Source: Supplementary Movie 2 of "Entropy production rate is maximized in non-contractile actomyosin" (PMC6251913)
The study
The authors build a cell-free actomyosin material from purified proteins. Stabilised actin filaments (F-actin) are crowded by methylcellulose onto a phospholipid bilayer, forming a thin, nearly two-dimensional sheet. Myosin is then added, and the authors test how the amount of motor activity affects the network.

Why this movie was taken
It follows one network after myosin addition; the text cites it when discussing high myosin density. The isoform is not stated, and myosin is not shown. Left: fluorescent F-actin (greyscale), clock in min:s, scale bar 10 µm. Middle: heat map of the local nematic order parameter q computed from the actin image (red, 1 = neighbouring regions aligned; blue, 0 = no alignment). Right: plot drawn as the movie runs, with the spatially averaged divergence of F-actin velocity (blue, left axis; negative = net inward motion) and mean q (green, right axis) against time in seconds. Frames are about 10 s apart, over 31 min. Myosin is probably added at time 0, as in the matching figure.

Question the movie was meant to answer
How do the actin network's appearance, local filament alignment and net flow change over time after myosin is added?

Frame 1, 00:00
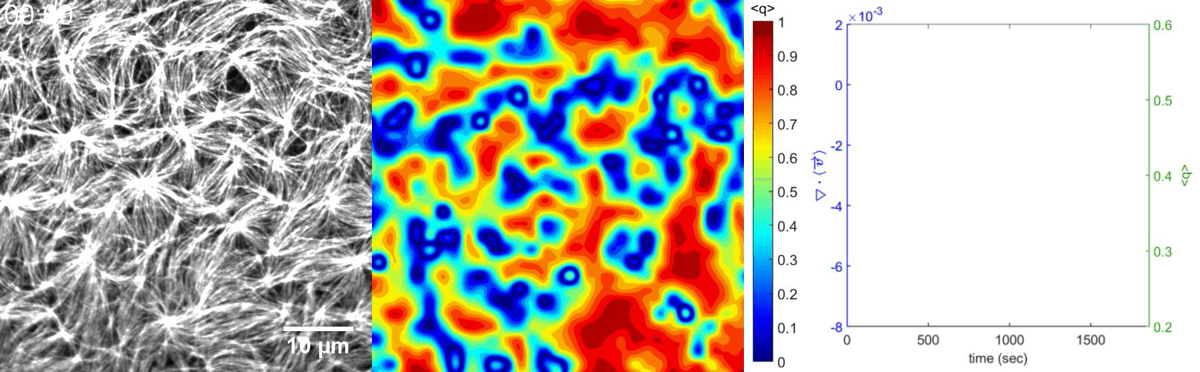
This is a pared-down cell cortex: stabilised actin filaments pressed by methylcellulose crowding into a thin sheet on a lipid bilayer, where they can slide and bend in plane. Because the filaments are stabilised, little turnover is expected, so reorganisation should come mainly from moving existing actin. Myosin supplies the force. In other reconstituted systems, multi-headed motor assemblies walk toward barbed ends, sliding filaments past one another, buckling some and gathering others. The experiment asks whether high motor activity keeps filaments aligned with their neighbours or pulls them together into net contraction, read out by q and the divergence of actin flow.

The sheet is already strongly structured at 00:00. Actin is concentrated in dense foci with bundles radiating from them, many bridging to neighbouring foci, while a few actin-poor gaps lie between. Alignment is therefore local: q is high where bundles run parallel or fan gently, and low in patches where orientations change sharply, as expected around foci and junctions. This pattern need not come from motors. In the study's companion movie of sheet assembly, similar foci and fans appear as actin accumulates, so crowding and bundling probably built them here too. Filament polarity is unseen. The plot is still empty, so whether the sheet is contracting cannot yet be judged.

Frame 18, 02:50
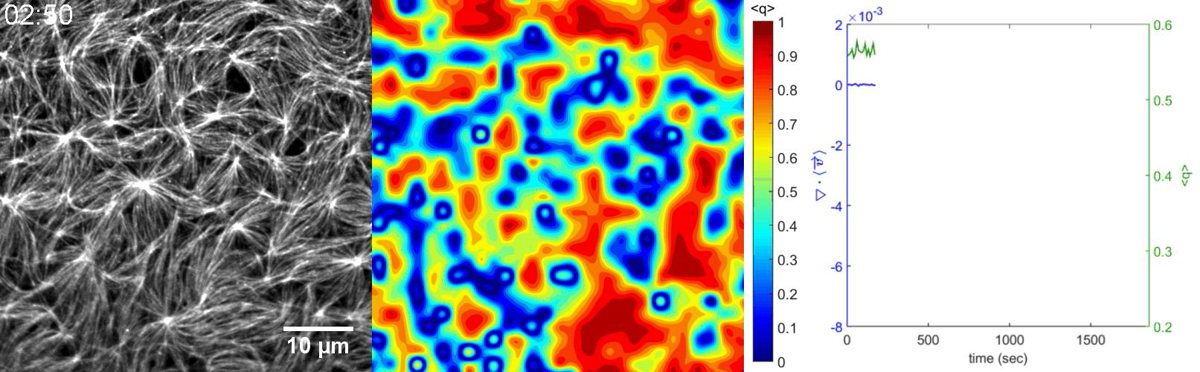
The actin sheet is mechanically quiet over these first three minutes: the same foci, connecting bundles and actin-poor gaps keep their places, and filaments neither stream into the foci nor pull the gaps wider. The plot agrees, with divergence flat at zero and mean q fluctuating around 0.56–0.57 without a trend. The large aligned domains also persist, while the smaller low-q patches between them flicker from frame to frame. Actin signal drops by roughly 40% in foci and gaps alike, mostly in the first two minutes and then much more slowly. Photobleaching would not normally slow so abruptly, so loss of loosely held filaments or haze above the sheet, or an optical change, may contribute; the unchanged pattern says that the sheet itself was not rearranged.

If myosin was added at time 0, it is probably still settling onto the filaments and assembling, with too few motors engaged to overcome the sheet's drag and entanglement. In a companion movie with myosin labelled, motor spots likewise accumulate gradually on the actin before it rearranges. Balanced pulling between foci could also hold the sheet still, but unseen myosin leaves that open.

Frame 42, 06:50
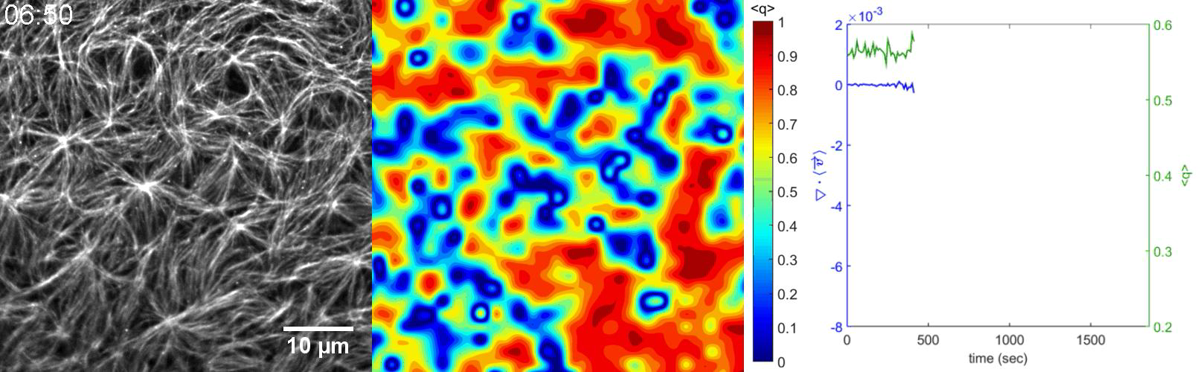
The actin sheet is starting to rearrange, but has not begun to contract in earnest. Filaments hold their places for less than the first minute; from about 03:30 they creep, and by 05:00–06:50 the network pattern changes clearly from one minute to the next, at similar rates in all parts of the sheet. From about 5 min, divergence, flat until then, wavers either side of zero and ends only slightly negative. Bundles shift and bend, and filaments begin to move across some of the actin-poor gaps, while the main foci stay put.

Filaments are thus moving locally without a sustained net gathering. Enough myosin has probably now engaged to slide and bend bundles, while entanglement and opposing pulls keep forces from adding up. Thermal drift seems less likely, since the same sheet was still earlier and does not shift as a whole, but myosin remains unseen.

Local alignment survives this first motion: the large aligned domains persist, and mean q stays near 0.56. Its final rise to about 0.59 could mean that sliding briefly aligns neighbours, but is too short to separate from flicker.

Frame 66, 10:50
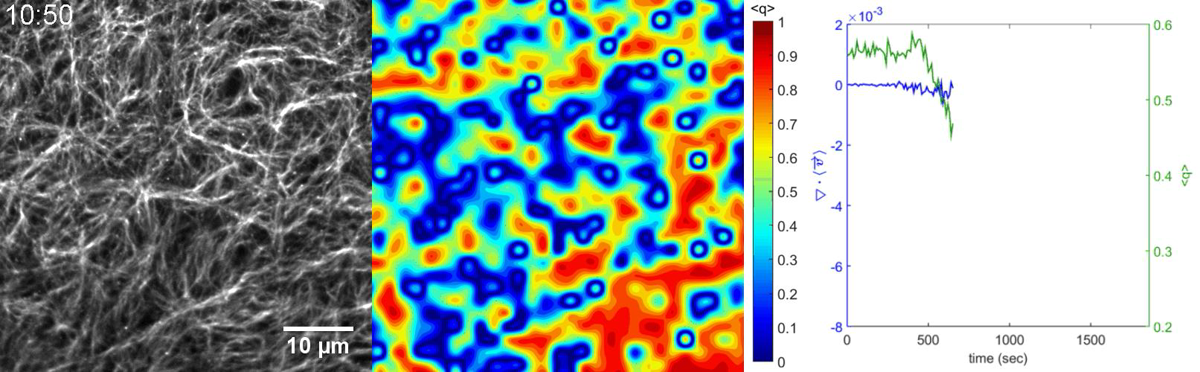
Motor activity now appears strong enough to break the sheet's local order, although it has barely begun to contract. Actin bundles hold their alignment until about 07:30. They then bend, kink and cross one another, and by 10:50 most radiating fans have become a wavy tangle. Mean q falls steadily from about 0.57 to 0.46 as the large aligned domains fragment, with the lower right holding out longest. Divergence dips only to about −0.6 × 10⁻³ near 09:45 and returns near zero, so disordering precedes sustained net inflow.

Probably, myosin sliding filaments of mixed polarity puts some under compression, and these slender filaments buckle. In simulations of similar networks, contraction is slower and weaker if filaments are made too stiff to bend (PMC5007339), so bending may help opposing pulls to add up. Filament rotation or sliding could also scramble alignment. Photobleaching alone would not bend bundles.

The foci loosen rather than collect actin, so they are not acting as contraction centres. The earlier rise in q was brief, not the start of lasting alignment.

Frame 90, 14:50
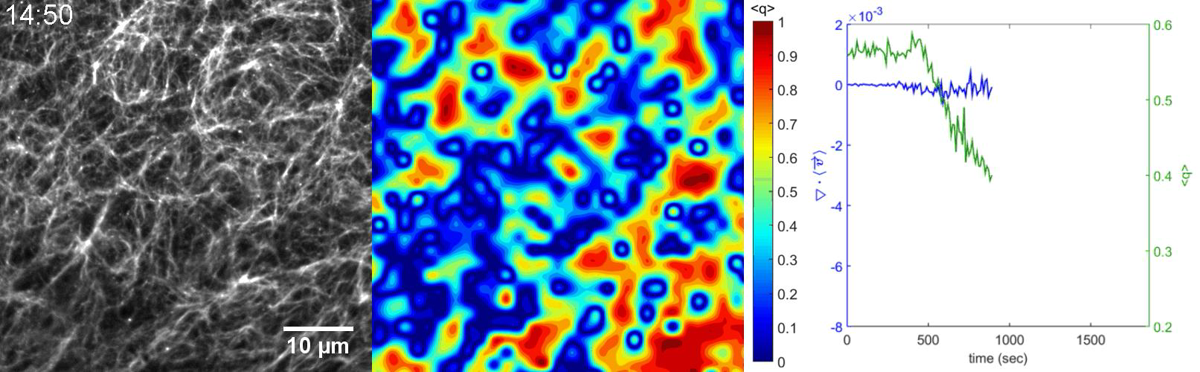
Motor activity is now probably stirring the actin sheet rather than contracting it. Bundles keep shifting, bending and crossing between frames, and the long straight ones give way to shorter, curved segments. Mean q falls further, from about 0.46 to 0.40, but more slowly than in the first collapse and with brief rebounds. Much of the sheet is already poorly ordered, and its aligned patches form and dissolve within a minute or two. The lower-right domain hardly takes part in this loss: q there stays at about 0.6–0.7 throughout, although its boundary shifts. Disorder is thus spreading through the sheet unevenly, perhaps because parallel filaments buckle less easily or because fewer motors have bound there.

Divergence swings to both sides of zero, by up to about 0.5 × 10⁻³, so local gathering and spreading still largely cancel. The earlier dip therefore looks more like fluctuation than the start of contraction.

Buckling and sliding have probably not yet joined local pulls into one inward flow. By 14:50, a compact node with short radiating bundles stands out in the disordered lower left, possibly a local gathering site. Actin signal is almost constant over this interval, so fading explains neither the moving bundles nor the lost alignment.

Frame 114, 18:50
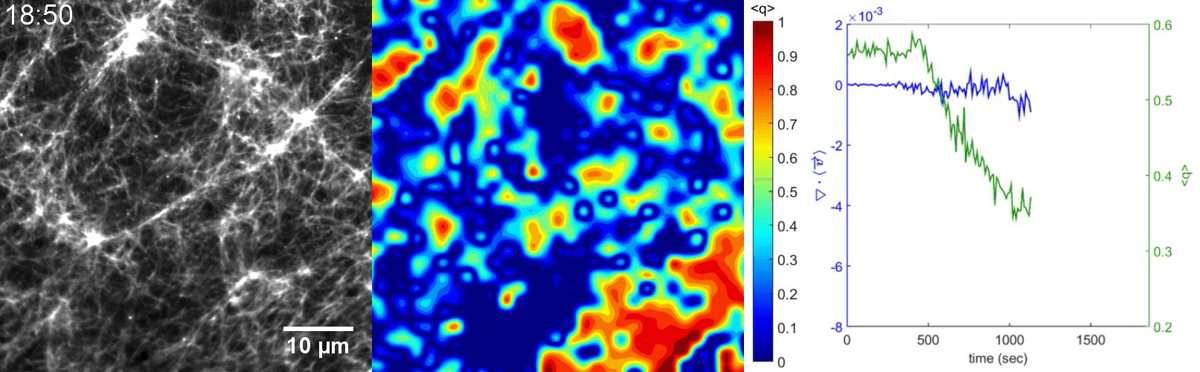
The actin sheet now crosses from stirring into net contraction. Until about 16:30, divergence still swings around zero while bundles in the upper sheet gather into a thick arc. From about 16:40 it stays negative, reaching roughly −1 × 10⁻³, as filaments collect into compact nodes and the mesh between them thins. The lower-left node loosens and then tightens, supporting my guess of a gathering site; new nodes form near the top by 17:30 and on the right by 18:50.

A straight bundle now links the lower-left and right nodes, probably held taut by opposing pulls. Motors, perhaps still accumulating, have probably made buckling and sliding add up over longer distances; motors that also crosslink filaments can join a network enough for this in similar sheets (PMC5007339). Filament severing could also help by freeing the mesh. The nodes brighten while the sheet's average actin signal barely changes, so existing actin is being redistributed into them.

Mean q falls to about 0.35, then levels or recovers slightly. Order is lost between nodes. The lower-right domain has not been drawn in and is still the most aligned part, but its q has now begun to fall, from nearly 0.7 to about 0.5.

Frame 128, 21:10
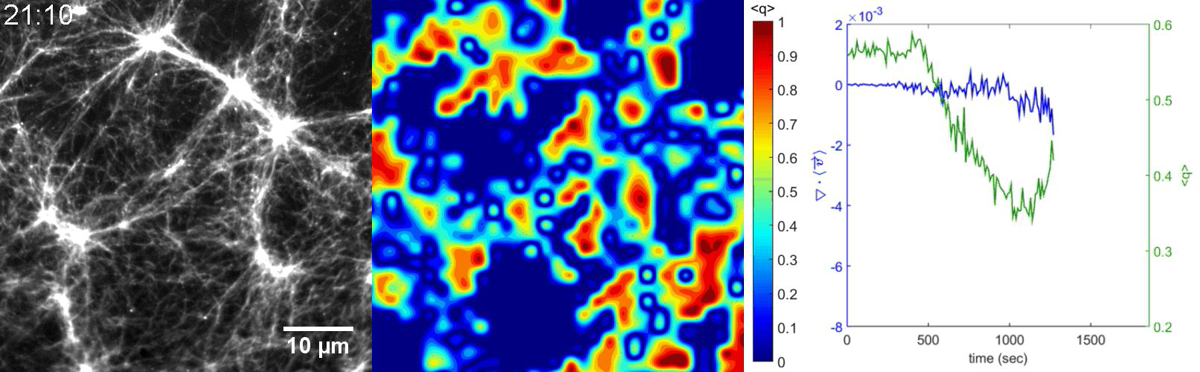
Contraction is now reeling the actin nodes toward one another. The top and right nodes close from roughly 26 to 21 µm apart, while the tangled actin between them condenses into a third node by 19:40 and then a thick, straight cable. Divergence fluctuates, twice returning almost to zero, but deepens to about −1.6 × 10⁻³. New gathering sites form lower right, joined to the right node by a curved bundle, and lower left, while the surrounding mesh thins.

Mean q rises from about 0.35 to 0.42–0.45, so order is returning in a different form. Filaments probably reorient along lines of tension between nodes and fan around them, as aligned strips appear along bundles while the old lower-right domain breaks up. Alignment also rises, though less, when only the actin-filled areas are counted, so reorientation is part of the gain. Loss of disordered mesh into nodes could add to it. Polarity sorting into asters could look similar, but filament polarity is unseen; radial alignment also accompanies contraction in similar sheets (PMC5007339).

The left–right bundle I thought taut frays and fades as a distinct straight link, perhaps because its filaments slipped apart, broke or were drawn into the nodes.

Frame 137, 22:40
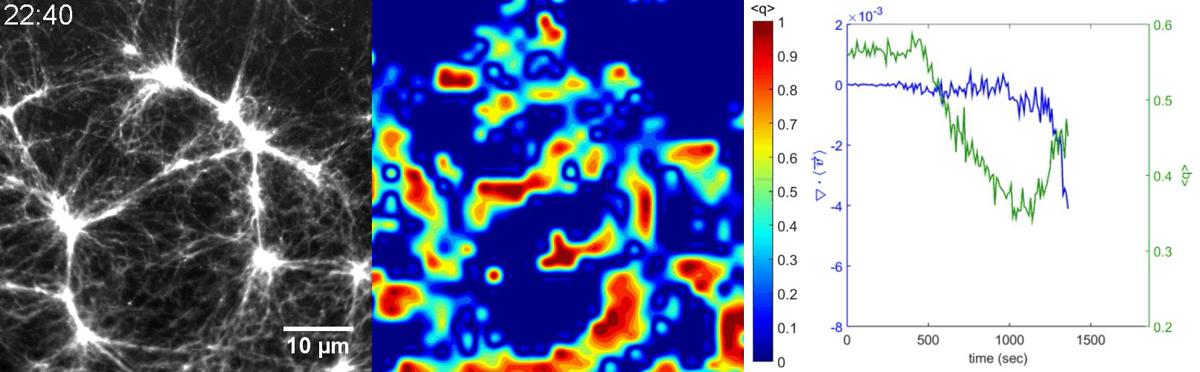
The sheet's contraction now accelerates sharply, and the nodes act as a connected, tension-bearing web. Divergence drifts to about −2 × 10⁻³ by 22:00, then plunges to about −4 × 10⁻³. The top and right nodes close from roughly 21 to 15 µm apart while their cable shortens, and the mesh above them empties. The curved bundle to the lower-right node straightens by about 21:40, as slack is probably pulled out, and the left and lower-left nodes become joined by a taut strand.

The left–right link I described as fading is rebuilt: loose strands from the left, middle and right nodes draw together sideways into one straight cable. Motors pulling across a better-connected web can probably transmit force farther, which may explain the acceleration; loss of resisting mesh could also help.

Mean q reaches only about 0.47, with high-q strips on cables and fans, supporting tension-driven alignment. The nearly empty mesh reads as zero on the map, so selective loss of disordered actin may still contribute.

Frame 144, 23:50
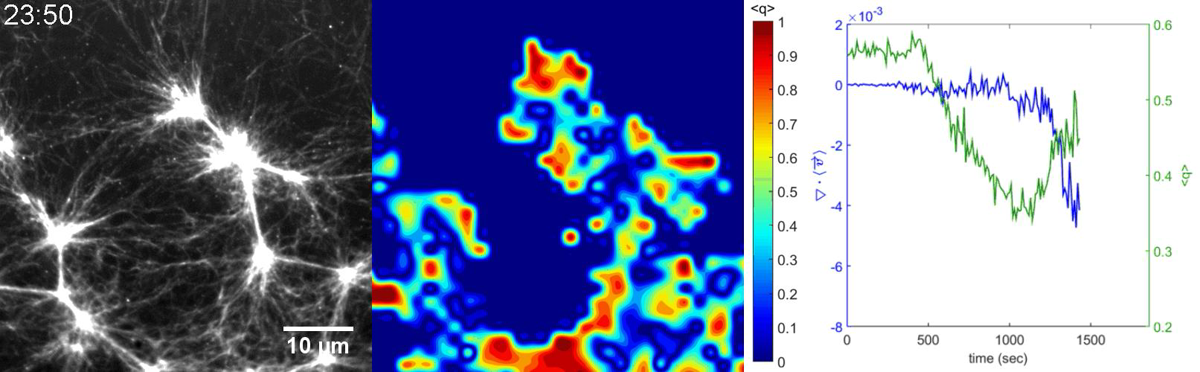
Contraction now breaks the actin web as well as shortening it. The left–right cable thins at 23:00 and by 23:20 its bright strand has parted, leaving faint filaments that dwindle over the next 20–30 s; its right-hand stub draws into the right node by 23:50. The two nodes do not spring apart: they stay about 27 µm from each other, and the left node keeps drifting, about 2 µm in this interval, at roughly its earlier pace. A link whose filaments slid apart or were drawn into the nodes fits this gradual loss; severing remains possible, but heavy drag could hide recoil. The stub's retreat looks like continued motor-driven gathering.

Elsewhere cables hold and shorten: the top and right nodes close from roughly 15 to 9 µm, and the intermediate node fuses into the right one. Straight filaments splay outward from the top node into emptied mesh, probably combed by drag as the node moves inward, though polarity sorting could also form such fans.

Divergence fluctuates between about −2.6 and −4.7 × 10⁻³, so losing one cable has not stopped net inflow. Mean q briefly touches about 0.51 before returning to 0.45, leaving no clear further gain in alignment.

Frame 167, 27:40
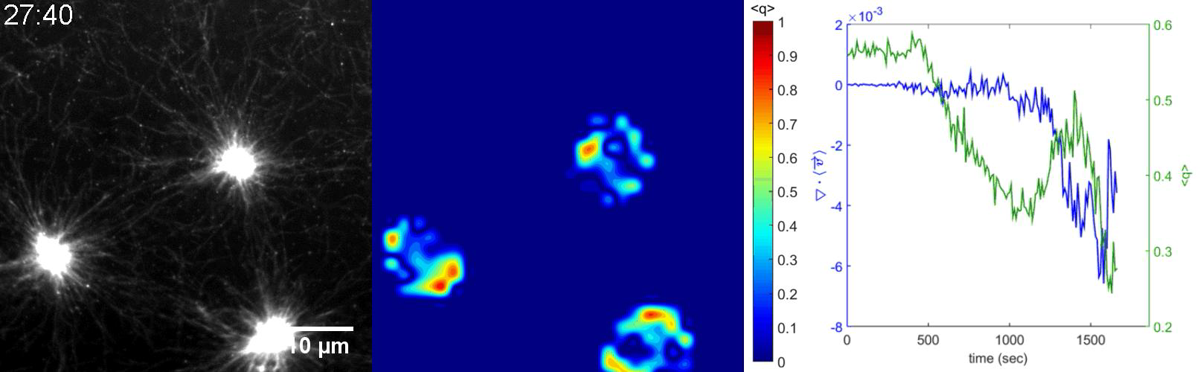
The web now breaks up into separate contracted clusters. The top and right nodes join by 25:10 and round up by 25:40, the left nodes become one by about 27:10, and the lower-right group draws together between about 26:00 and 27:40, leaving three actin asters roughly 25–31 µm apart. The cable to the lower node lengthens from about 16 to 21 µm as it thins, because the lower node is pulled some 7 µm toward the lower-right group while the upper cluster barely moves; by 27:40 the cable is gone. The long cable along the bottom fades similarly. Neighbouring clusters therefore probably won a tug-of-war, drawing filaments out of these links, though severing could also contribute.

Divergence plunges to about −6.5 × 10⁻³ near 26:20 during these mergers, then weakens sharply and fluctuates as connections and loose mesh run out. In similar sheets, divergence also passes its minimum as the network aggregates (PMC5007339).

Mean q drops from about 0.45 to 0.25–0.28. Tension-driven alignment thus appears transient, probably tied to the cables. By 27:40, however, the map registers only small patches around the asters. These remain visibly radial, but their filaments splay within short distances, their cores are saturated and their faint outer strands read as zero, so low q need not mean random filaments.

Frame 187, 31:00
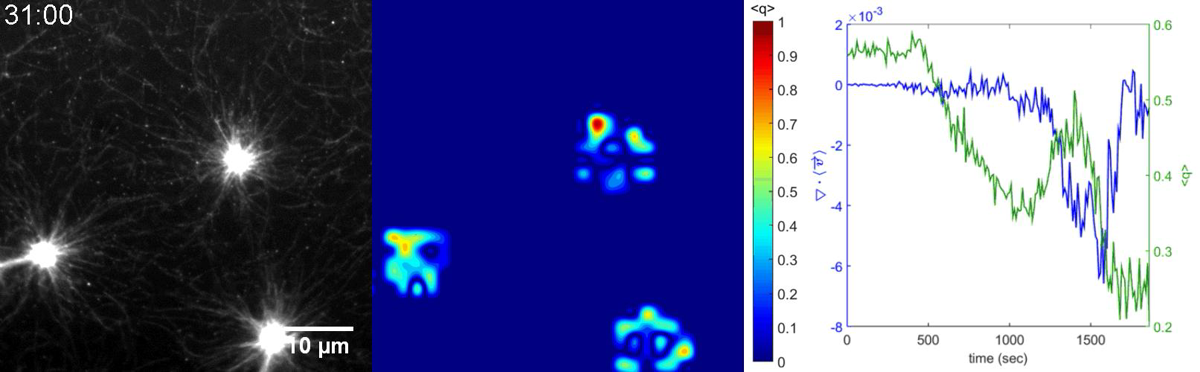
The asters have probably contracted about as far as their remaining connections allow, so network-wide contraction is largely over. Divergence recovers to about zero by 28:20, is briefly positive near 29:20 and then fluctuates mostly between zero and −1.8 × 10⁻³, so a weak inward flow remains. The top and lower asters barely move and get no closer, leaving only sparse, fine filaments between them. Motors may still be active, but without connecting cables their force probably cannot gather actin over long distances. Motor inactivation or ATP depletion could also contribute; neither is visible.

The left aster argues against complete loss of force: its outward strands gather from about 28:30 into a thickening, brightening bundle leaving the field, while it shifts about 1 µm that way. A neighbour outside the view is probably pulling it.

Mean q stays near 0.21–0.29 as aligned patches flicker around the asters, the only places the map still registers. Overall, the sheet lost alignment before contracting, regained some while cables bore tension, then lost it as the web separated into asters. Their slightly smaller bright cores could reflect compaction or photobleaching.

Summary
Stabilised actin filaments form a thin sheet on a lipid bilayer, and added myosin, unseen here, presumably slides, bends and gathers them. Until about 03:30 the sheet was still, with foci, fanning bundles and mean q near 0.56. Filaments then began to creep, moved clearly from about 05:00, and from about 07:30 bent and crossed into a tangle. Mean q fell to about 0.35 by 18:50, while divergence stayed near zero until about 16:40. Buckling and sliding of mixed-polarity filaments probably scrambled the sheet before local pulls added up.

Sustained contraction followed. Actin gathered into nodes joined by cables, the mesh emptied, and plotted q recovered to 0.42–0.51 as filaments lined up along cables and fans. Inflow strengthened sharply after 22:00 and peaked at about −6.5 × 10⁻³ near 26:20, as nodes fused and links thinned or parted. By 27:40 three separate asters remained, 25–31 µm apart. Strong inflow ended by 28:20, leaving a weak one, probably because few force-bearing connections were left, and q stayed at 0.21–0.29.

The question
The movie answers the descriptive question clearly. The network passes from a bundled, aligned sheet (00:00) to a disordered mesh with almost no net flow (10:50), then nodes (18:50), a cable-linked contracting web (23:50) and isolated asters (31:00). Alignment falls, partly recovers and falls again, while divergence goes from zero to strongly negative and back near zero.

It answers the cause only partly. Myosin is unseen, and one network cannot show how motor amount sets behaviour. The study's companion movies help: a sheet being assembled forms similar foci and fans, and a sheet with labelled, accumulating myosin loses its pattern without collapsing into nodes over 51 min. Late q is also less secure: actin-poor areas read zero on the map, the plotted mean must leave most of them out because counting them would bring it to about 0.03, and aster cores are saturated.

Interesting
1. Disorder precedes contraction by about nine minutes (07:30–16:40). Filament bending may be needed before forces add up, or motors may simply still be accumulating toward a threshold. In similar sheets, strain rises abruptly above a critical myosin density (PMC5007339), and the companion movie shows that disorder need not lead to collapse. The order is certain here; the cause is not. Test: image labelled myosin, track filament curvature, and vary filament stiffness with crosslinkers.

2. The lower-right aligned domain outlasts the rest: its q stays at 0.6–0.7 until about 16:00 and is still near 0.5 at 18:50, when the other quarters have fallen to about 0.2–0.3. Parallel filaments may resist buckling or share polarity and so slide without compression; alternatively, less myosin bound there. Persistence is clear, the explanation a guess. Test: map myosin and filament polarity, and compare pre-aligned with disordered sheets.

3. Alignment rebounds while cables join nodes, then collapses as they vanish. Contraction also survives the loss of one cable by 23:20, whose two nodes do not spring apart, so that link had probably slipped or bore little stored tension. Order may report tension in a redundant web. I am moderately confident: alignment also rises, though less, within actin-filled areas alone, but loss of disordered mesh adds to it. Test: cut cables with a laser, measure recoil and follow q using only actin-rich, unsaturated regions.

